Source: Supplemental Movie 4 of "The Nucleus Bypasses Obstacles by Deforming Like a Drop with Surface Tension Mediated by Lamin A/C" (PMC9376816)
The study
The authors culture cells on arrays of thin vertical posts, made to be about as stiff in bending as single collagen fibres, and film the nucleus as cells migrate among them. They test what the nuclear lamina protein lamin A/C contributes.

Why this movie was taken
It shows mouse embryonic fibroblasts lacking the Lmna gene (Lmna-/-), which encodes lamin A/C; a separate movie shows wild-type cells. White is NucSpot Live 650, a live DNA dye marking nuclei. Red is rhodamine-labelled microposts (rhodamine-fibronectin coating), about 1 µm wide, probably the 5 µm tall PDMS type, in circular patterns with gaps narrower than a typical nucleus. Cell outlines are not labelled. Live confocal imaging, single panel. The printed clock runs from 00:00 to 12:00 h over 73 frames, so about 10 min per frame. The printed scale bar is 20 µm (the supplement text says 5 µm).

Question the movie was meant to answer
How do the shape and movement of nuclei without lamin A/C change over time when they meet microposts?

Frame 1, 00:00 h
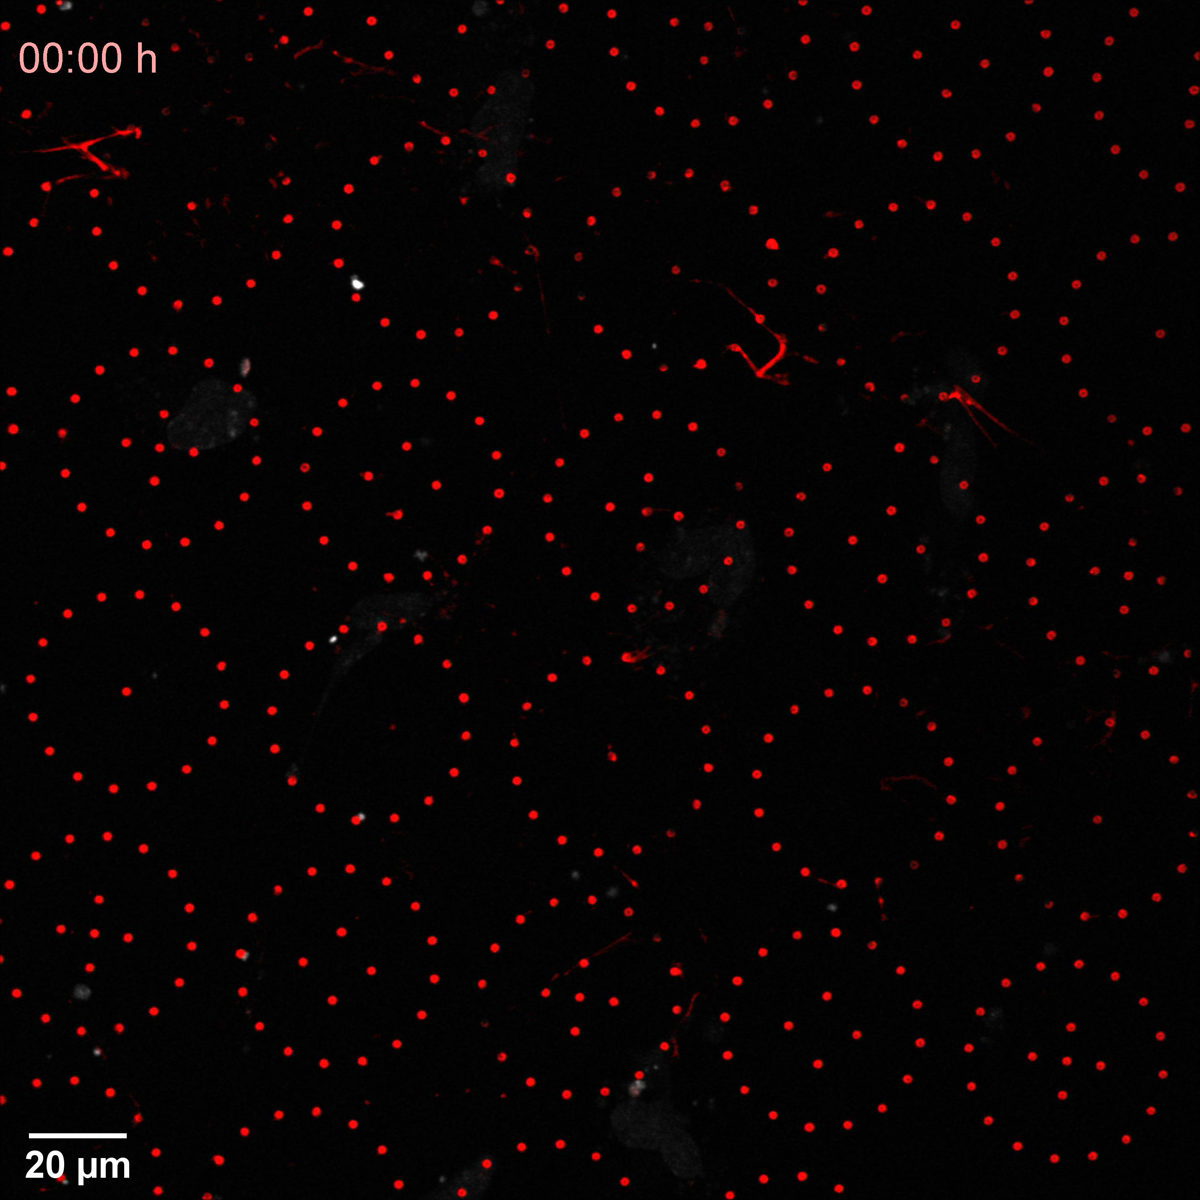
Each fibroblast here pulls its nucleus, normally its largest and stiffest organelle, through a field of slender fibronectin-coated posts. The cell grips fibronectin through integrins, and actomyosin contraction, together with cytoskeletal links to the nuclear envelope, moves and flattens the nucleus. In other work, lamin A/C, a filament meshwork under the inner nuclear membrane, gives the nucleus much of its resistance to large deformation, and Lmna-/- nuclei are softer, often misshapen and more prone to rupture. The experiment asks whether a nucleus lacking this meshwork slides past posts, is indented by them, or becomes caught.

The few nuclei in view are already among the posts. The large central nucleus has an irregular outline with posts lying within or against it, while another, left of centre, is elongated and trails a thin, faint extension past a ring of posts. A nucleus near the bottom edge looks two-lobed, though this could be two touching nuclei. These shapes fit compliant nuclei, but one frame cannot show whether posts caused them. NucSpot staining is faint, so fine extensions may be missed. Rhodamine-fibronectin strands between posts suggest that the unlabelled cells have probably been pulling on and remodelling the coating. The small bright DNA-positive spots could be nuclear fragments or debris from dead cells.

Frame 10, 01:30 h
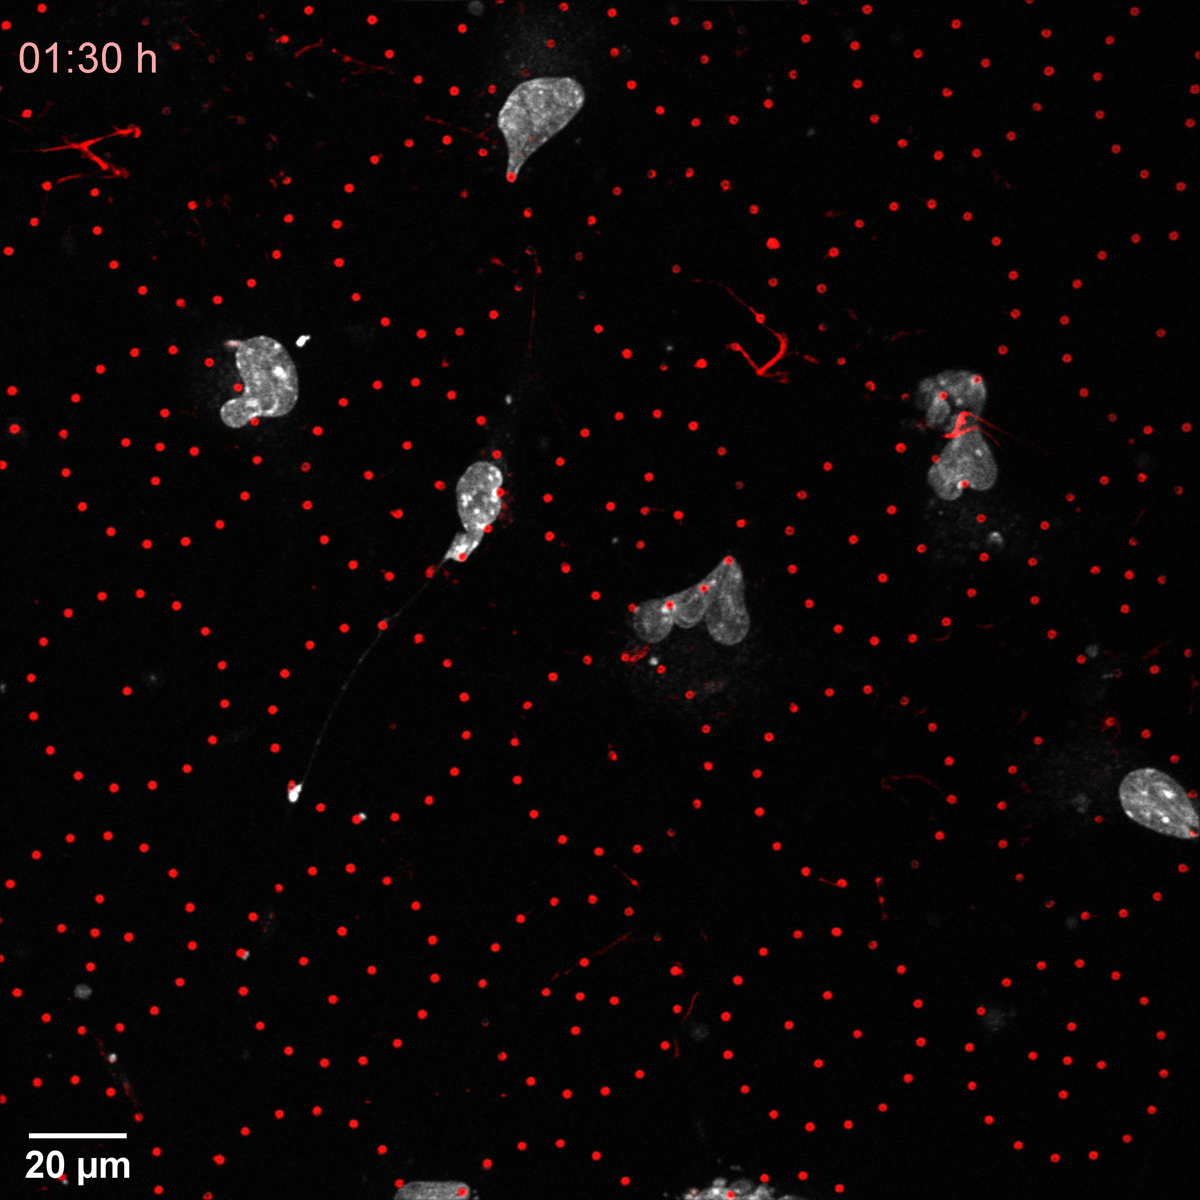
These Lmna-/- nuclei yield locally where posts hold them while the rest of the nucleus keeps moving, so the earlier suspicion that posts cause the odd shapes is now well supported. The upper nucleus has shifted away from a post that still holds its tip, drawing it into a teardrop. The central nucleus hangs over a row of posts as separate lobes, and the left nucleus has folded around a post, forming a side lobe.

The nucleus left of centre advances, forks around posts, then retracts one branch and becomes compact. Its extension is now a DNA-positive thread more than 50 µm long, ending in a bright knot still caught at a distant post. Cytoskeletal forces probably pull the nuclear body forward while snagged envelope and chromatin trail behind; without lamin A/C, little resists this stretching. Whether the envelope encloses the whole thread is unknown.

The general brightening, which reveals chromocentres (dense heterochromatin), mostly reflects NucSpot loading.

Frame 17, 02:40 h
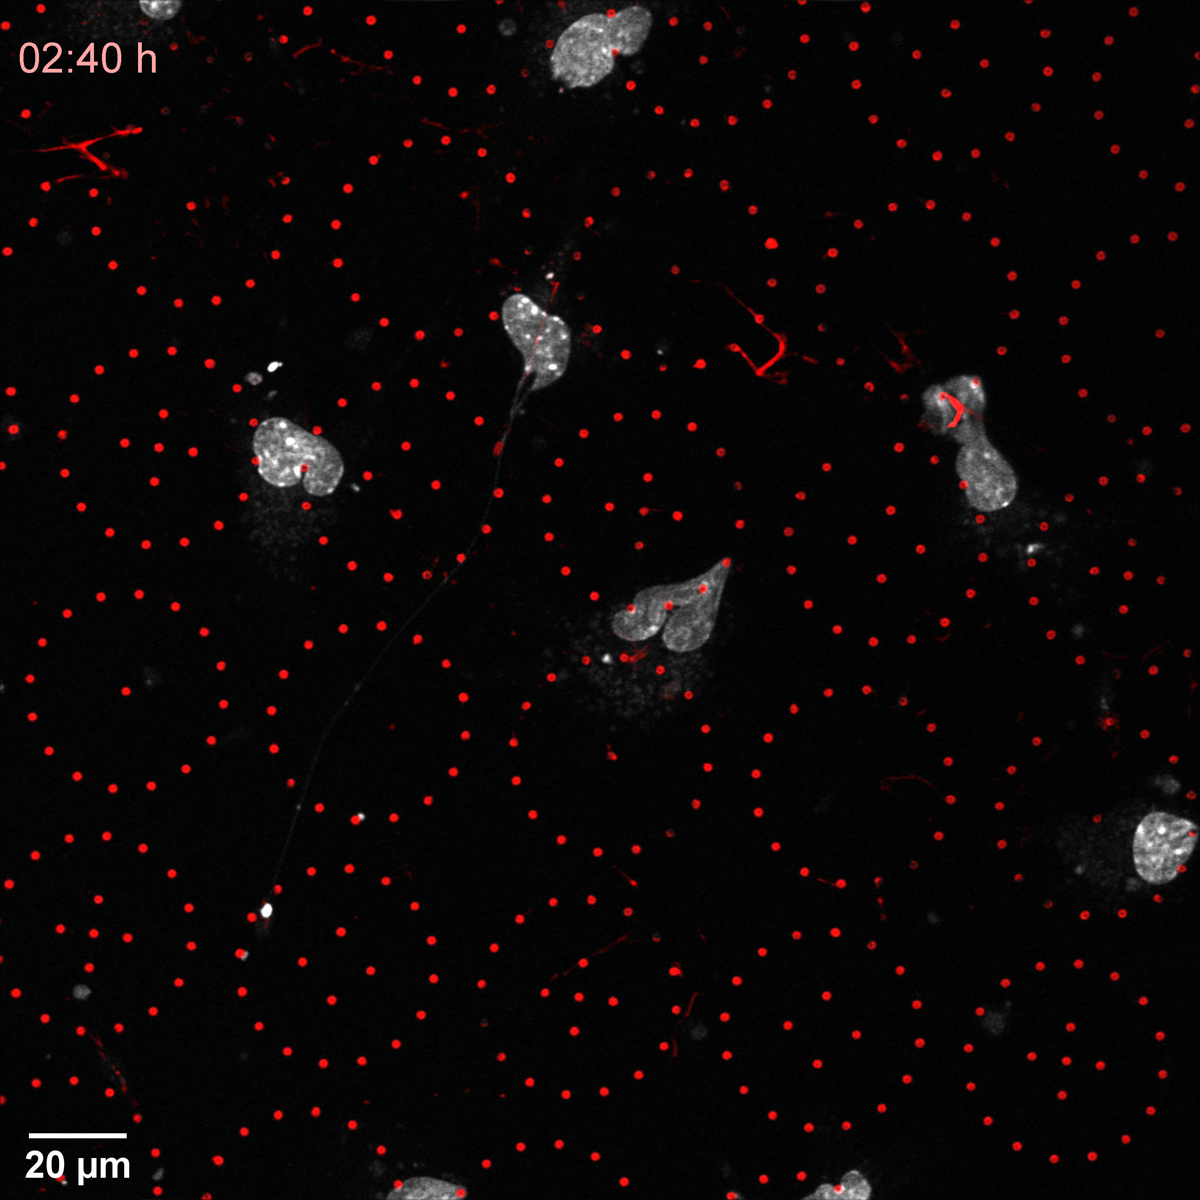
Nuclear indentations now prove reversible: once a post lets go, the Lmna-/- nucleus rounds up quickly. The upper nucleus slips its held tip after 02:00 and becomes oval before indenting on another post. The left nucleus unfolds by 01:50, then folds around a new post. Residual elasticity probably comes from B-type lamins, chromatin and cytoskeletal confinement, none labelled here.

The thread-bearing nucleus squeezes into a narrow spindle around 02:00, advances roughly 35 µm in all, and broadens again by 02:40. Its thread now exceeds 100 µm. The terminal knot stayed at its post until 02:00, then shifted about 25 µm away from the nucleus by 02:20. The knot is therefore not simply a fixed snag; an adherent trailing tail, or another cell, may pull it rearward.

The right-hand nucleus stretches into a dumbbell with a continuous neck, one lobe still among posts, while the central nucleus remains hung up, so escape times vary widely.

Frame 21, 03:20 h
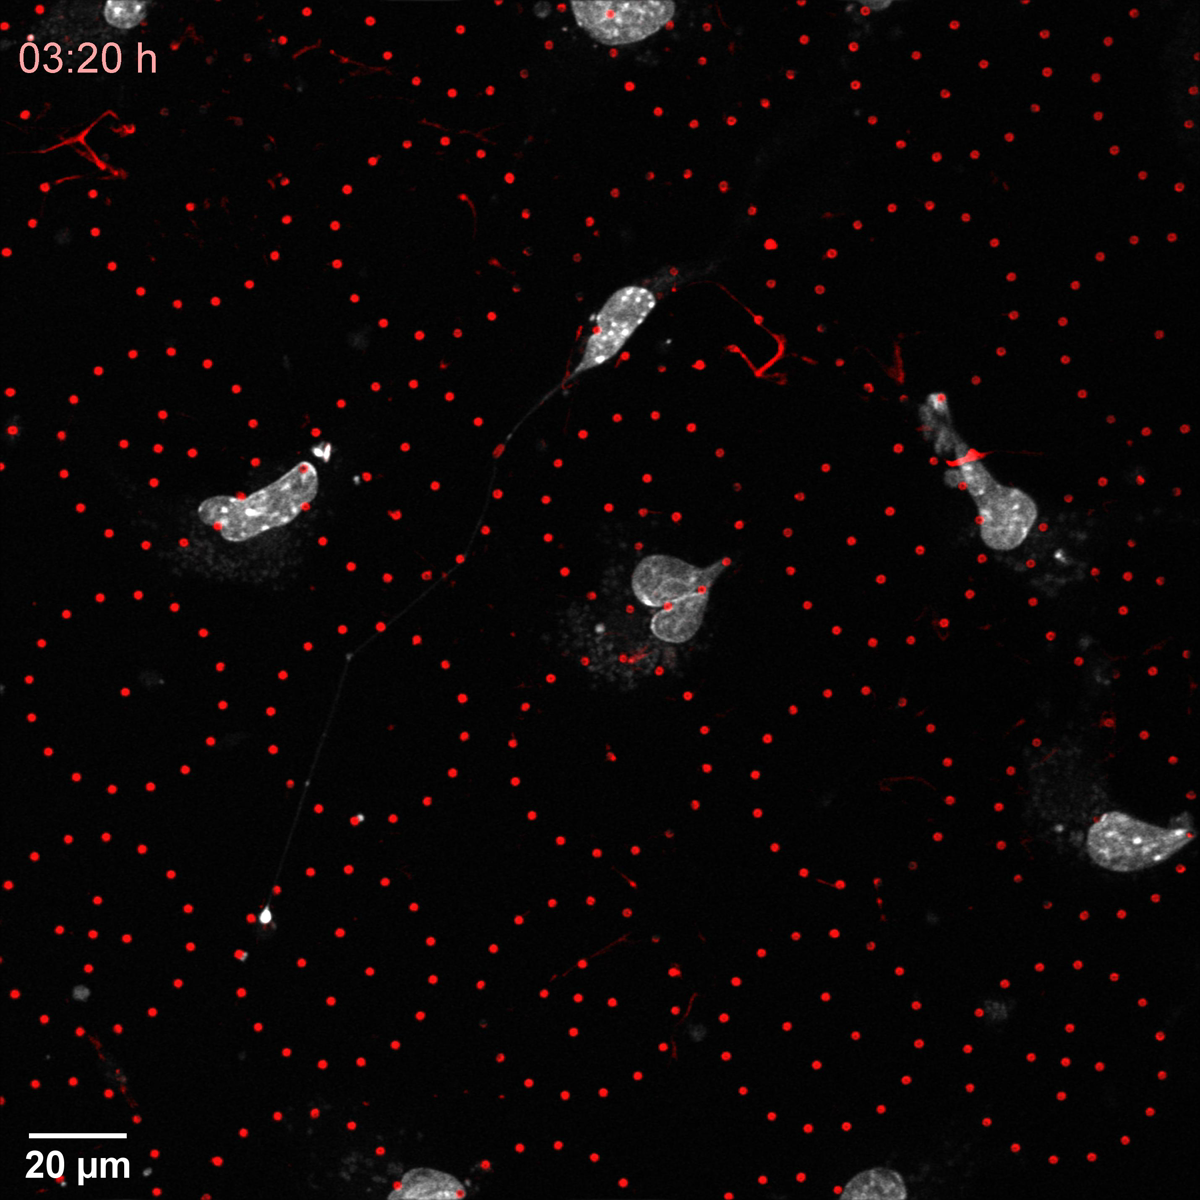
The thread-bearing fibroblast is turning, and its nucleus follows the new direction. Faint dye extends ahead of the nucleus, probably in a new leading protrusion. A post notches the nucleus into a heart shape at 03:00, yet within 20 minutes it has slid past and become a smooth teardrop, advancing about 18 µm overall. The terminal knot now hardly moves, while the curved thread straightens into segments that bend near posts, as expected under tension. One sharp kink has no visible post, so the thread may lie in a thin cell tail adhering elsewhere.

The left nucleus again unfolds, becoming a rod between posts. The central nucleus frees one lobe, but its two rounded lobes stay pressed together along a cleft spanning two posts, its tip still caught.

The right nucleus's rear lobe has thinned into a lumpy, uneven tail, with a fibronectin strand crossing it. Buds there suggest envelope blebbing, but rupture is not shown. The right-edge nucleus changes from rounded to teardrop, its tip trailing at a post.

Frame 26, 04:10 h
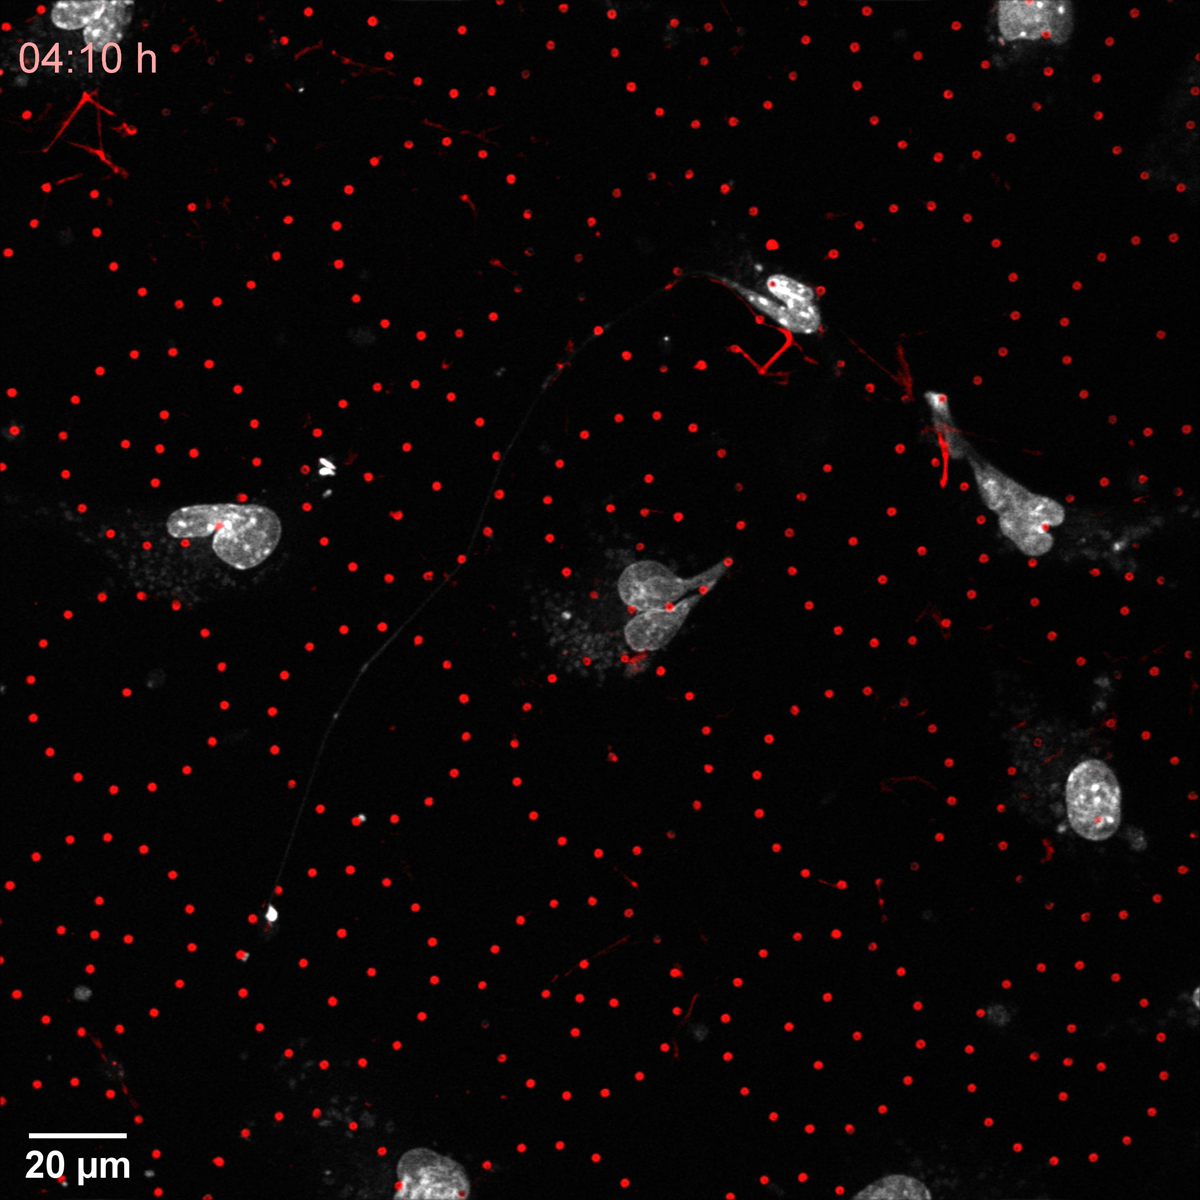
The Lmna-/- nuclei keep switching between capture and release, and release is abrupt. The left nucleus draws out a tail toward a post until 04:00; ten minutes later the tail has recoiled and the body is folded around another post. The right-edge nucleus frees its tip between 03:40 and 03:50, but is then still pear-shaped and becomes a smooth oval only by 04:10. Recoil of the tip therefore takes no more than about 10 minutes, while full rounding takes another 10-20 minutes.

The thread-bearing nucleus advances roughly 27 µm by 03:30, then slows as it meets a post and folds into a hairpin. Its rear knot hardly moves, so the thread lengthens to roughly 175 µm and its sharp kink smooths into an arc, probably because a tail adhesion let go under tension.

The right nucleus pulls its lumpy rear material into the main body, while its rear tip stays caught and its front becomes notched. This weakens the blebbing suggestion. The central nucleus remains trapped, with both lobes now tapering toward the snagged tip.

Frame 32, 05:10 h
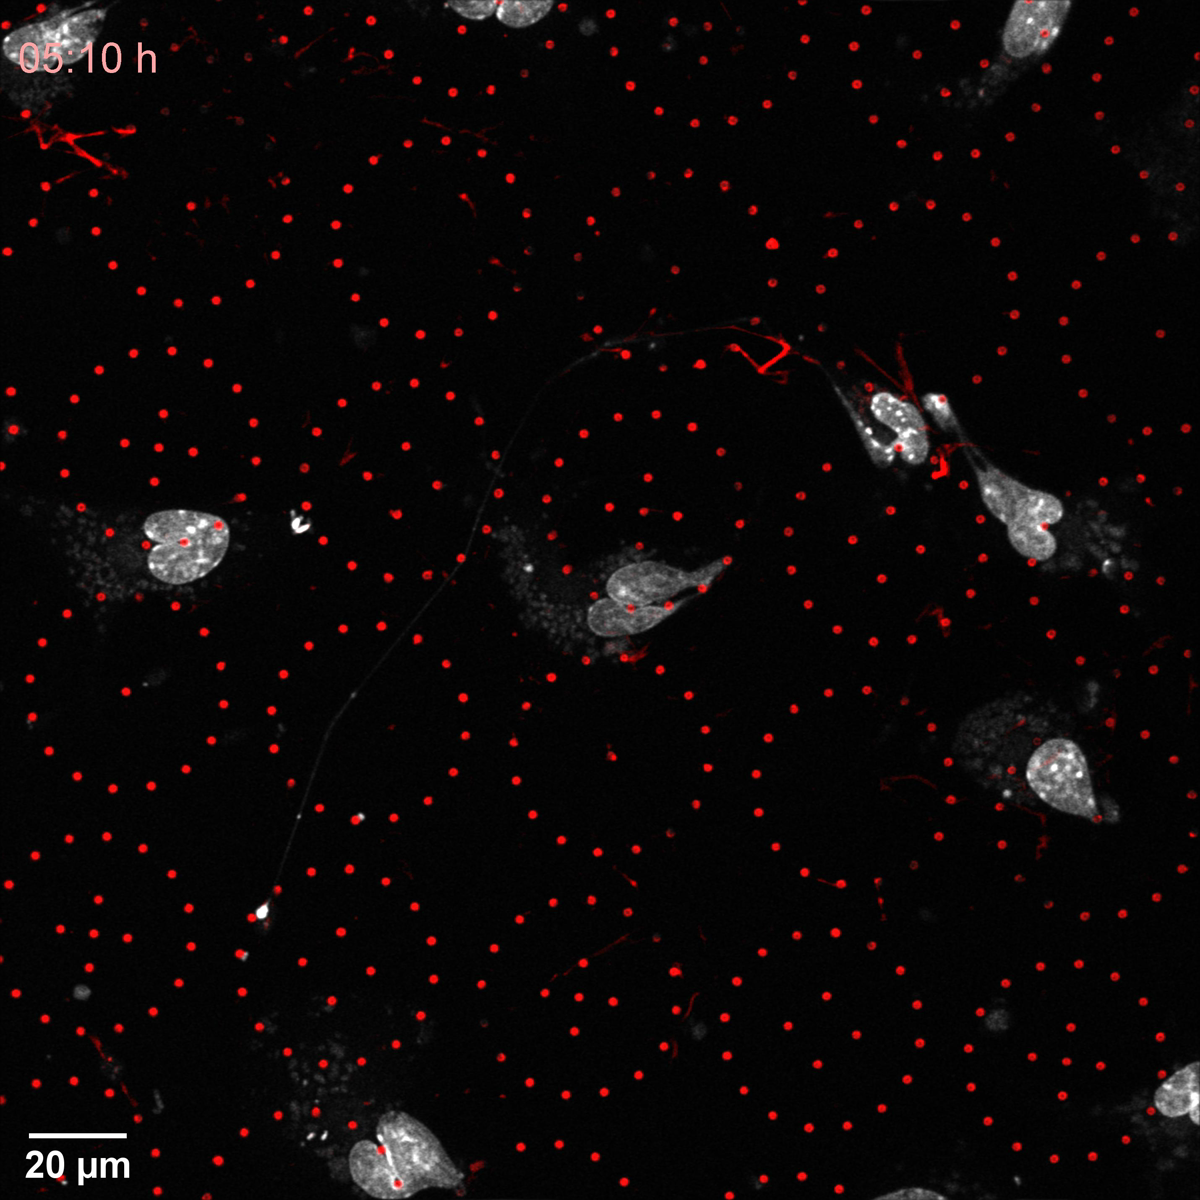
The Lmna-/- nuclei are still being towed faster than they can restore their shape. The thread-bearing nucleus travels about 35 µm, stretching into a hook-ended rod by 04:30, then buckling into a loop and tight folds among the next posts. Its bend leads and one limb runs back into the thread, as if force acts on the middle while the tail holds one end. The rear knot barely moves, so the thread reaches roughly 200 µm; its arc has also cut inward past posts, as expected under tension.

The left nucleus becomes more compact by 04:40, then is cleft deeply by another post. The right-edge nucleus, an oval at first, is drawn back into a teardrop as its body moves away from a post holding its tip. The right nucleus stays pinned at both ends, its neck thinning to a fine bridge. The central nucleus is still snagged, but its lobes lengthen away from the tip and its cleft takes in another post, probably from continued cytoskeletal pulling.

